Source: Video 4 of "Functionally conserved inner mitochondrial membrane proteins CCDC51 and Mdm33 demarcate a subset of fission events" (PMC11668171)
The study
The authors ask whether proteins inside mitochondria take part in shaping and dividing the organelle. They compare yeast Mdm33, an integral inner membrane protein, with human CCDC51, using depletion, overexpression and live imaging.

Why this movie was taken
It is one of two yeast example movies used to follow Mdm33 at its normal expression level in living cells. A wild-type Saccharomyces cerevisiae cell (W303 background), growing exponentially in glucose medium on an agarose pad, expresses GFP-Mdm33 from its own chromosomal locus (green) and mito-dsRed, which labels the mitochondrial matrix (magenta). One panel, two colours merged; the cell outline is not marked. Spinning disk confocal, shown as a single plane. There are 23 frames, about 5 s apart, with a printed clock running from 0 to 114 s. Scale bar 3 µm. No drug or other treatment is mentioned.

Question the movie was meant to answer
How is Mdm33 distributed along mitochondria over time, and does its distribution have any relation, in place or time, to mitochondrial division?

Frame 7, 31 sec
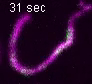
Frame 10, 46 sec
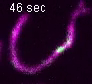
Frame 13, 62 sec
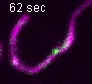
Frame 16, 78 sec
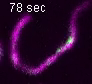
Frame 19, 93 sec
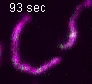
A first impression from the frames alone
A matrix waist beside, not under, the Mdm33 focus persists while Mdm33 fluctuates, deepens as most Mdm33 leaves, and becomes the cut. Frames: mito-dsRed is thin beside the focus from 52 s, eases without fully filling at 62-72 s, deepens at 78 s when the stronger Mdm33 enrichment is at the elbow, pinches at 83 s and is cut by 88 s. A smaller Mdm33 enrichment remains next to it. Established: Dnm1 works from the outer membrane, and how the inner membrane is prepared is less clear. Inference: Mdm33 may start or flank a constriction that other machinery then holds and finishes, with scission at the border of the assembly rather than through it. Gathering beside an already narrow place fits equally well.

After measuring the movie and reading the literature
Waist forms under Mdm33, then splits beside it
In one dividing yeast mitochondrion the matrix thins under a cluster of the inner-membrane protein Mdm33, and the thin place then sits just to one side of the cluster for about half a minute and becomes the cut; a second yeast movie shows the same change only briefly, and two human movies do not show a steady sideways offset.

What cannot be tested comes first: nothing in these yeast movies labels Dnm1, Atg44, ER or outer membrane, so whether Mdm33 causes a constriction is open. What follows is position and timing in one division, with one more yeast movie and two human ones measured.

The reader saw a matrix waist beside, not under, an Mdm33 focus, persisting while Mdm33 fluctuated and becoming the cut. Tracing the mitochondrion confirms the waist and corrects the position. At 46 s there is a strong focus and no waist beside it. At 52 s the waist is under the focus, within 0.13 um. In 7 of 7 frames from 57 to 88 s it lies 0.3-0.6 um beyond the focus, away from the elbow. Channel misalignment has the wrong sign to produce this. The waist eases at 62-72 s, then falls to 0.70, 0.55 and 0.26 of the median; neighbouring Mdm33 is about half at 78-83 s and partly returns at 88 s.

Several measurements count against a wider claim. Dips just as deep occur elsewhere; one lasts 57-83 s away from Mdm33 and is never cut, though it is broad, as an out-of-plane stretch would be. A dip within 0.65 um of the focus is matched by 53% of random shifts; only the consistent far-side position is rare (1%), in a window chosen afterwards. In Video 5 the focus sits on the waist in four frames, then 0.4 um to one side in two as the waist deepens, but later weak maxima fall on either side. Human CCDC51 in Video 6 sits on the waist at frames 46-61, and in Video 8 the small offset reverses before the cut. A steady offset is thus seen in 0 of 3 other movies.

The source paper reports 21 of 73 divisions marked by Mdm33 and 11 of 21 foci gone at fission; Fig. 5A shows this event but skips the pinch. It does not report waist or offset. The nearest known case is ERMES, which marks yeast divisions, lies adjacent to Dnm1 and stays on one tip. Reversible matrix constriction before division is also known, as is Dnm1-linked constriction without Mdm33.

Inference: Mdm33 marks the neighbourhood of this division, and something else may hold and cut the waist. What is left as new is a measured under-then-beside position, steady in one yeast division and brief in a second: a new case of a known kind.

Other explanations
1) One-off geometry: a mobile, patchy protein happens to lie near a cut. FOR: foci appear and vanish throughout; a dip within 0.65 um is reached by 53% of random shifts; steady offset in 0 of 3 other movies. AGAINST: same side in 7 of 7 frames (1% of shifts, window chosen afterwards); the paper finds 21 of 73 divisions marked against 4 expected. About 30%.
2) Mdm33 gathers beside an already narrow place. FOR: dips at 0-5 s (0.76-0.78 of flank) lie 0.36 um from a focus, on the other side; shallow Video 5 dips (0.82-0.86) at 4-8 s lie 0.10-0.16 um from the focus, so a slight narrowing could come first there. AGAINST: the early dip here fills, and the 46 s focus has no dip beside it. About 10%.
3) Focus or tilt. FOR: other dips as deep never cut; only one plane shown. AGAINST: those are usually broad, the waist is not, and a real separation follows. About 10% as the whole explanation; it may explain the 57-72 s fluctuation.
4) Channel shift: tested, wrong sign here. Under 3%. In Video 5 the shift is larger (1.5 px) and changes which peak is strongest at 43 s.
5) Saturation, bleaching: checked, not the cause.

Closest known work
Nearest: PMC3654481 (Murley 2013, opened): ERMES foci mark 54-60% of yeast divisions, go to only one of the two new tips, lie adjacent to Dnm1, and constrictions resolve in 15-60 s. Same kind of one-sided flanking marker and similar time; differs in being an ER-mitochondria tether.
PMC11668171 (source, opened): same event; marking and dissipation reported, waist and offset not.
PMC4680886 (Klecker 2015, opened): mdm33 deletion lowers fission, but Dnm1-GFP-dependent matrix constriction and division still occur.
PMC5472732 (Cho 2017, opened): reversible matrix constriction before division in neurons, at ER contacts; no Mdm33.
PMC11423663 (Furukawa 2024, opened): Dnm1 and Atg44 at constriction sites; without Atg44 the sites are not cut.
PMC12215465 (Ringo, search abstract only): stable Dnm1 constrictions without fission.
Left as new: only the measured under-then-beside position of Mdm33 relative to the waist, in one event and briefly in a second.

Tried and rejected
Channel shift as cause: wrong sign. 'Only waist in the mitochondrion': rejected, 49 comparable dips in 17 frames. 'Beside from 52 s': rejected. 'A dip near the focus is itself unusual': rejected, 53% of shifts match. Width as proof of physical constriction: not usable. 'Focus before waist' in human Video 6: not testable, the focus is already on the waist in the first frames. My earlier statement that this order recurs in the CCDC51 movies is withdrawn. Video 6 offsets scatter up to 0.49 um before frame 46, partly from one arm dimming; Video 8 tracking fails after frame 69; human movies were not channel-corrected.

